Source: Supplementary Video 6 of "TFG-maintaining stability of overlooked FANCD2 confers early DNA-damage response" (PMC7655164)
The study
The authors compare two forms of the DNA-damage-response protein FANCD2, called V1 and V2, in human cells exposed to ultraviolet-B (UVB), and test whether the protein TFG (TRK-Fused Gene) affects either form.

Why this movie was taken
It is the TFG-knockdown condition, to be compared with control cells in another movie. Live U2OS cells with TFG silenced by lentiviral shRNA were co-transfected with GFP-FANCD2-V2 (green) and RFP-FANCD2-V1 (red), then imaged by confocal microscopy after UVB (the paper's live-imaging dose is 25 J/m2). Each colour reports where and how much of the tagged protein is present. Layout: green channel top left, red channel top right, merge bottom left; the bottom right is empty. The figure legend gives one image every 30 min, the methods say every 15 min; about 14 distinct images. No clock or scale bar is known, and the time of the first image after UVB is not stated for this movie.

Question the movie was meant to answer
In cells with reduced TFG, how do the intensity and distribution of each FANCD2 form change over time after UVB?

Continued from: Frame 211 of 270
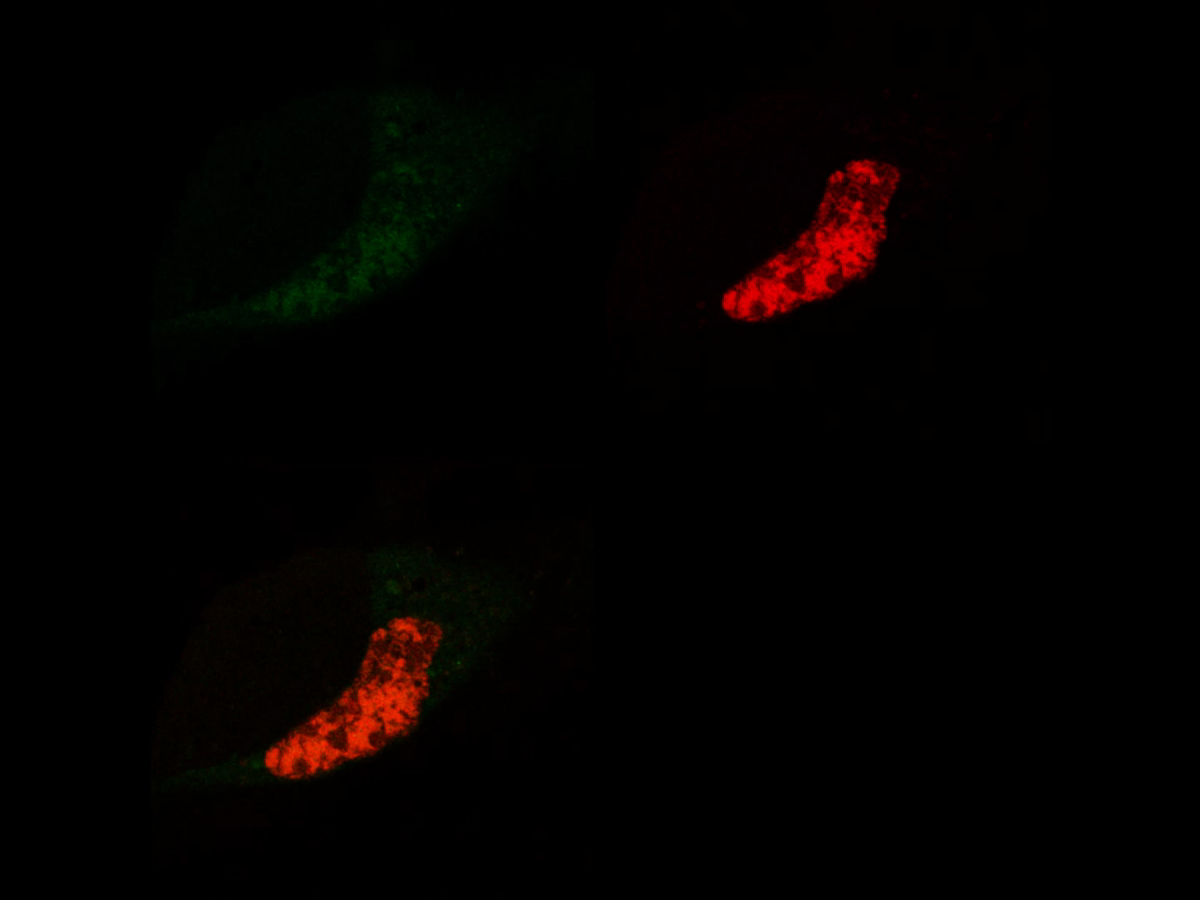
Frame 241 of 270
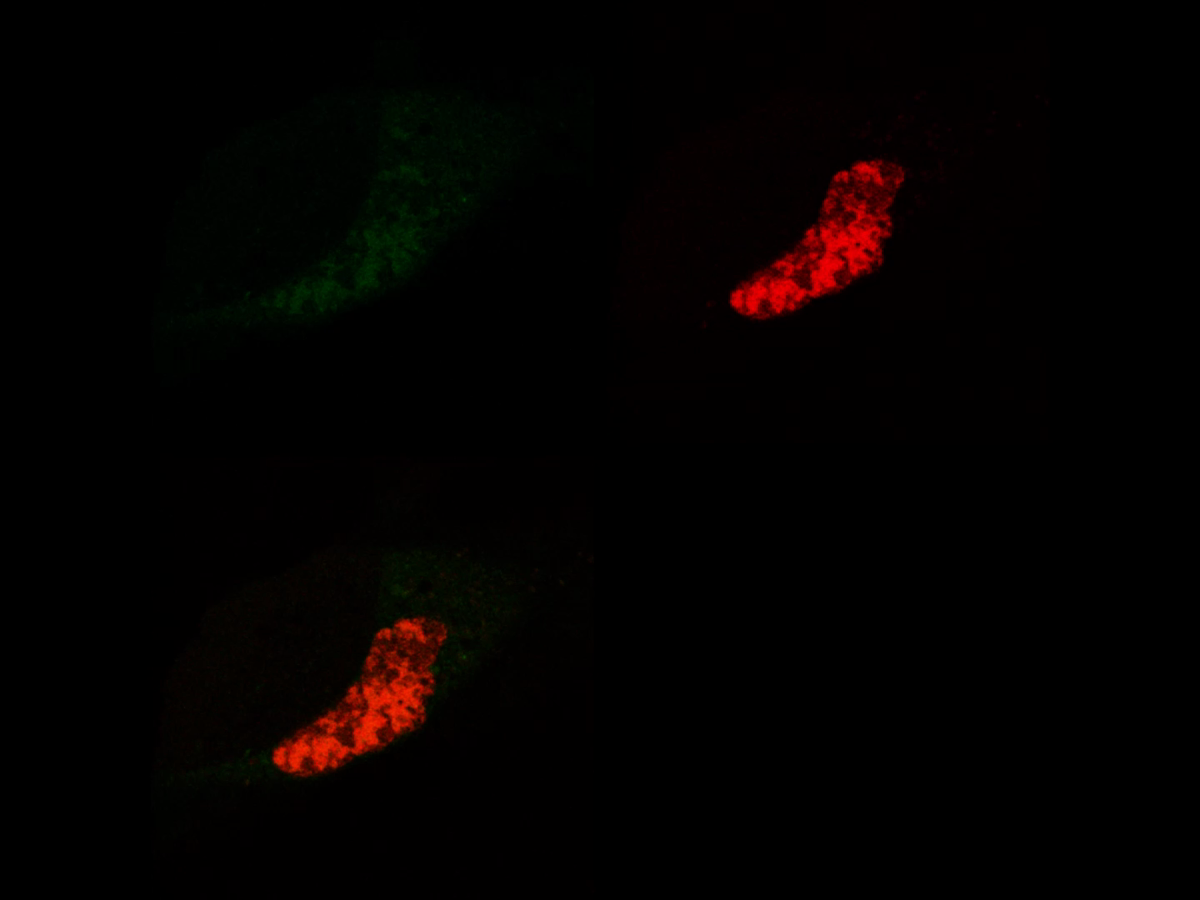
The expressing cell continues to lose GFP-V2 from cytoplasm and nucleus together, leaving only a faint nuclear network and a weak haze in the upper cytoplasm, while RFP-V1 stays strong and nuclear. The loss remains gradual and cell-wide, with no late rebound or inward shift of V2, so the choice between turnover and GFP bleaching is unchanged.

V1 keeps the same overall architecture: two rounded gaps along the outer side and the V1-poor upper zone persist, and there are still no discrete repair foci. The gap near the lower end, which I had grouped with the probable nucleoli, has become smaller and less distinct. It may have moved out of the section as the nucleus shifted slightly, so its identity is less certain.

Faint RFP specks persist in the outer cytoplasm, as they have from the start, and a couple remain just beyond the lower nuclear end. They have not clearly multiplied. They could be small amounts of V1 or RFP fragments in lysosomes, or autofluorescence, and they give no sign of V1 export.

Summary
FANCD2 normally works in the nucleus, where monoubiquitination clamps it and its partner FANCI onto DNA (PMC7156235). In this TFG-silenced U2OS cell the two forms began apart: RFP-V1 was nuclear, and GFP-V2 was equal in nucleus and nearby cytoplasm but strongest in the outer cytoplasm (frame 1). Nuclear V2 rose about 9% by frame 31 and then declined. Cytoplasmic V2 fell sooner and faster, so the nucleus-to-cytoplasm ratio climbed from about 1.0 to 2.1 by frame 151. Thereafter both pools faded roughly together, ending at about half the starting level in the nucleus and less than a quarter in the cytoplasm. V1 stayed nuclear; its mean signal rose by about 55% up to frames 151 to 181, then levelled off. The nuclear section lost about 29% of its area and the cell drew in its margins. No discrete repair foci appeared. The neighbour's weak V1 left its nucleus and spread through the cell by frame 31, and that cell rounded up by frame 151. The file holds nine distinct images, so it spans about 2 or 4 hours, depending on whether the interval was 15 or 30 minutes; the delay after UVB is unknown.

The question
Partly answered. With TFG reduced, V2 intensity falls strongly and its remainder is relatively nuclear, through greater cytoplasmic loss rather than clear import. V1 remains nuclear. Its rise has two phases: total V1 in the section grows by about 25% by frames 91 to 121, fitting accumulation, RFP maturation or a changed section; the further brightening to frame 151 accompanies nuclear shrinkage without more V1. GFP dims in all five of the paper's other movies too, typically to between a tenth and a third over eight intervals in those long enough, whatever their conditions, which I could not confirm. Dimming of V2 is therefore not specific to this recording, and bleaching is likely to contribute, although uniform bleaching would not shift the ratio between compartments. One strongly expressing cell, without an identified control or an unirradiated cell, cannot show that TFG loss or UVB caused any of this.

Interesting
1. The neighbour releases V1 from its nucleus within one interval, keeps about four fifths of it spread through the cell, and later rounds up (frames 1 to 31, then 151). Mitotic entry with nuclear envelope breakdown fits, but the late rounding and absence of visible division leave a delayed mitosis or envelope rupture in a dying cell. I am confident of the spread, not the cause. An H2B marker and a lamin or nuclear-import reporter would decide.

2. The nucleus narrows and its interior coarsens: V1 and V2 share patches around widening gaps (frames 31 to 211), while the outer tip withdraws and the cytoplasmic tail thins to about half its width. Retraction, stress, early death or pressure from the rounding neighbour could do this. Confidence in the pattern is high; a changing section could exaggerate it. Z-stacks with H2B, a nucleolar marker, a membrane dye and a caspase reporter would help, as would low-light and unirradiated controls.

3. V2 occupies the cytoplasm although V1 is nuclear. From other work, the two share their first 1,427 amino acids (PMC5410239), including the nuclear localization signal in the first 58 (PMC3836817), so V2's different tail, the GFP tag or its expression level may keep part of it outside. The cytoplasmic pool fades faster without losing its granular texture, perhaps through faster turnover or some transfer into the nucleus. Confidence is low. Swapped tags, photoconvertible V2 and proteasome or lysosome inhibitors could distinguish transfer from loss, with TFG re-expression testing its role.

